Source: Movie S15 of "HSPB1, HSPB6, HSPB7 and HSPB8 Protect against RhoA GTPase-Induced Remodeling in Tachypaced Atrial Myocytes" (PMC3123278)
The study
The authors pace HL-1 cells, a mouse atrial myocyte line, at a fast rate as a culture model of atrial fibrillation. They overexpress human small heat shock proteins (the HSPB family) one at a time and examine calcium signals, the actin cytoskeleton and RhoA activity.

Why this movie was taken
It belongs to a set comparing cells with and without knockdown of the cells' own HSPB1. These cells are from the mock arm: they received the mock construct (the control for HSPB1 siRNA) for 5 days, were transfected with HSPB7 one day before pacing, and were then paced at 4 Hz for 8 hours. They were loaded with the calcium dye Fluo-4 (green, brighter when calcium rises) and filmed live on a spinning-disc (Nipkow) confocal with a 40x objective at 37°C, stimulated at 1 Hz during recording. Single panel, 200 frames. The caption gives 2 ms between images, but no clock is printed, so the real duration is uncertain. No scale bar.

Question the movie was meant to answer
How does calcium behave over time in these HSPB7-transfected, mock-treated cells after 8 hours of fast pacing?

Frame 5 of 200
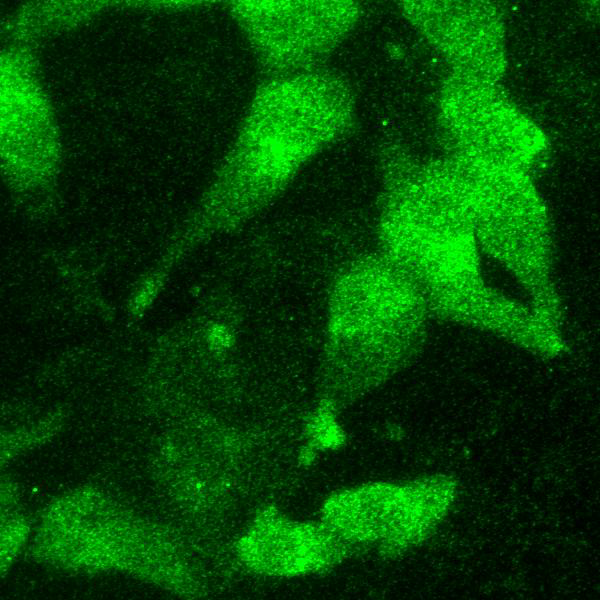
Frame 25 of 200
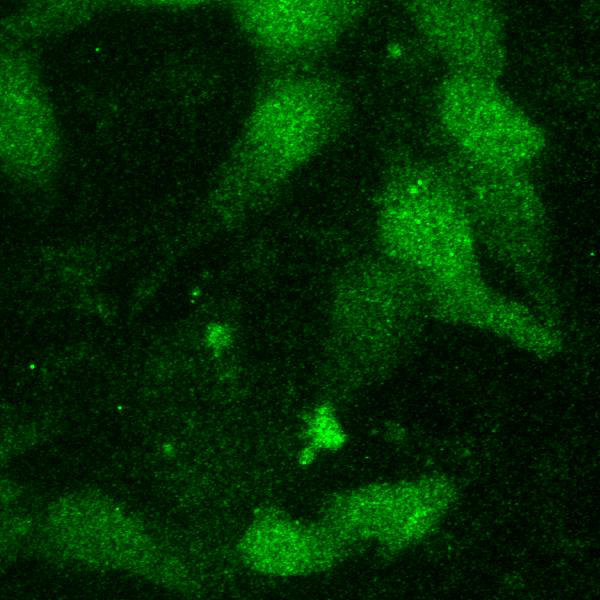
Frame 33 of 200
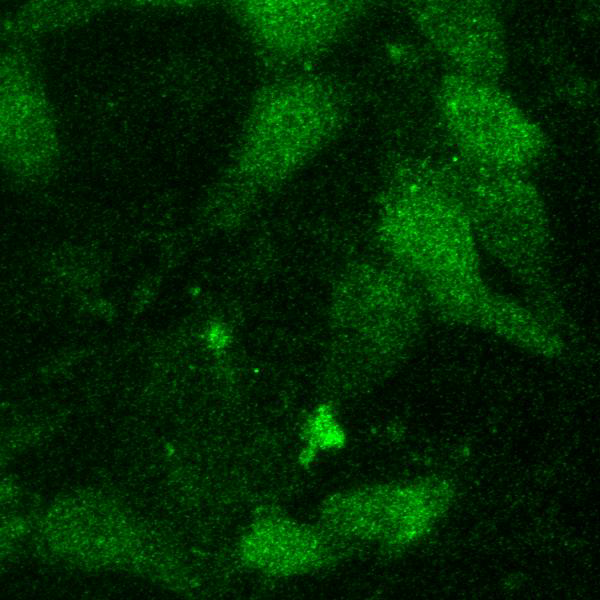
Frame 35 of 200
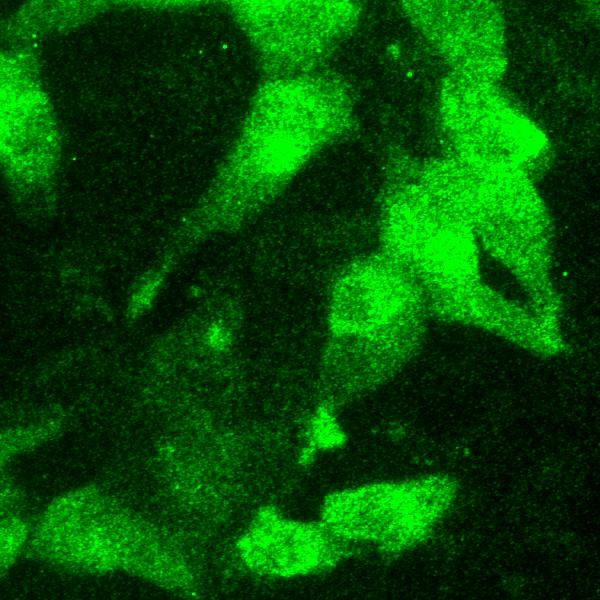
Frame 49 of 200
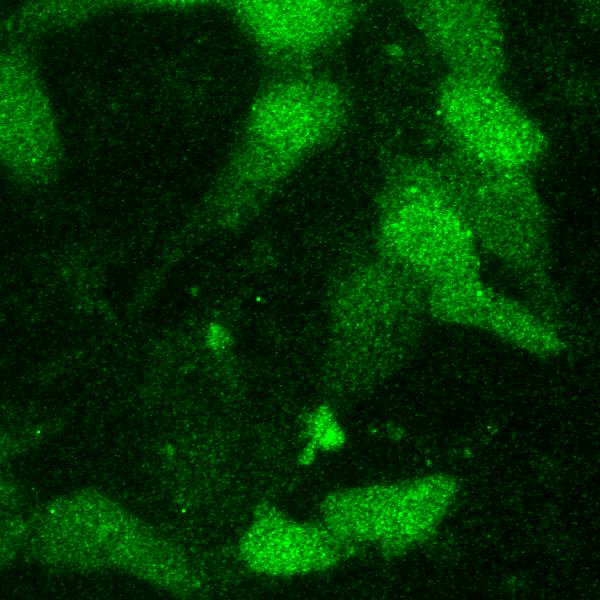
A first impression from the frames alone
Touching myocytes start together but clear calcium in a fixed order on every beat. Seen: all responsive cells begin rising in the same frame, yet the dim cell and the right-hand neighbour fade first on each beat, while the large central, upper-right and paired cells stay bright (frames 12, 74, 103, 131, 165, 194). Known: HL-1 clones differ in calcium kinetics. Inference: electrical triggering is shared, but each cell sets its own recovery through SERCA, exchanger, buffering, action potential length or HSPB7 dose. Cytosolic calcium is evidently not equalised through gap junctions within a beat. A field average would hide this.

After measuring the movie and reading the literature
Some touching heart cells clear calcium differently
In a cluster of touching cultured heart cells, two cells lose their calcium signal faster than their neighbours on all six beats measured, but other touching pairs do not differ, and slow zones inside the cells (probably nuclei) and overexposed pixels account for part of what the eye sees.

The first reader saw touching heart cells start together and clear calcium in a fixed order. A fixed order is too strong, but two fast cells beside slower ones are real in the fluorescence.

Beats start 30 frames apart, which at 1 Hz is about 33 ms per frame, not the captioned 2 ms. Cells start within about one frame of each other, with small repeatable offsets. After removing a roughly 4-frame flicker that also appears in debris, the dim and right-hand cells fall to half in 7.5-9 frames, the large central cell in 13 and the upper-right cell in 15.5, and the two groups stay apart in 6 of 6 beats. Ranks inside each group swap.

What counts against it: bright cells are clipped, and clipping a fast cell artificially slows it from 8.75 to 12.2 frames. A nearly clip-free tail measure separates the groups in only 2 of 6 beats. Two of seven touching pairs here, and two of five in S1, show no reliable cytoplasmic difference. In the paired cells the whole-cell gap vanishes in cytoplasm.

What survives: patches with little clipping still differ, 6.6-6.8 against 13-14 frames. Choosing cytoplasm-like blocks on odd beats and testing on even beats keeps the groups apart in 3 of 3. A sharp step at the dim-central border runs opposite to what overlap would give.

Maps also reveal slow, late-rising zones inside cells, slower than cytoplasm in 11 of 11 cells here, 8 of 9 in S1 and 4 of 4 in S16. Late rise on odd beats predicts slow fall on even beats in 12 of 13 computable regions here and 9 of 9 in S1. They are probably nuclei, but there was no nuclear stain. Whole-cell viewing mixes the two compartments.

The cause of the cytoplasmic difference is untested. Dye loading is a live rival, because brighter regions are slower (rho 0.34-0.71 in unclipped blocks of this movie, S16 and S1). HSPB7 is not needed, since S1 has neither HSPB7 nor fast pacing and a similar spread. Gap-junction coupling was not tested.

The paper reports amplitude only. Neighbouring myocytes in intact mouse heart already differ by 30-60% in decay, HL-1 clones differ, and slow nuclear calcium is established. What is left as new is the HL-1 setting. This is an ordinary case of known variation.

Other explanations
Dye load or dye saturation (0.35): for, brightness correlates with half-width in unclipped blocks (rho 0.36 here, 0.71 in S16, 0.34 in S1) and slow cells have lower F/F0 (1.8-2.0 v about 3). Against, the dimmer tail is slow (13-14 frames), and the by-patch link with the tail measure is weak (rho 0.42, p 0.12, n 15). Not separable without calibrated dye.
Clipping alone (0.1): for, the gain simulation and the weak tail-only separation (2/6). Against, low-clip patches and unclipped S1.
Nuclear sampling alone (0.1): for, the paired cells' gap vanishes in cytoplasm. Against, held-out fast-quartile blocks still separate the groups 3/3. Nuclei just out of plane cannot be excluded.
Out-of-focus overlap (0.05): wrong direction at the dim-central border.
Flicker (<0.02): common to all cells, filtered.
HSPB7 dose (0.05): transfection per cell is not visible.

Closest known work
Nearest: PMC4290493 (passages read): adjacent myocytes in intact mouse heart, spinning disc, differ 30-60% in decay constant, with no added contribution of coupling to the heterogeneity. Left as new: only the setting, HL-1 cells in culture, with the same pairs followed beat by beat.
PMC3938655 (passages read): HL-1 is heterogeneous; clones 2 and 6 differ in time to 50% and 90% calcium decay. Separate clones, not neighbours.
PMC6373492 (passages read): nuclear Fluo-4 transients at 1 Hz are delayed and decay slower (baseline of the isoprenaline experiment, tau 773 v 416 ms), rat ventricular cells. Explains the within-cell part.
PMC3596315 (passages read): Fluo-4 in paced HL-1 cultures, delay per cell; no neighbour decay comparison in the passages returned.
PMC4405540, PMC12259345: abstracts seen in search only.

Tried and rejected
Strict rank order: not supported. A difference in every touching pair: rejected, 2/7 here and 2/5 in S1 do not differ reliably. Flicker as biology: rejected. Exponential tau on folded beats: 5-6 v 12-19 frames in the named cells, but slow tails do not reach baseline, so not used; one paired cell gave 7.8, inside the middle range. One S1 cell was faster in the centre than in the cytoplasm (-2.2 frames) and one region here showed no rise-fall link (rho -0.06). S2 regional stability is weak (ICC 0.46), and onset outliers of 2-6 frames in S2, S9, S13 were not interpreted. Patches and pairs were picked by eye after seeing the maps; the odd/even test is the only held-out check. Touching was judged by eye.

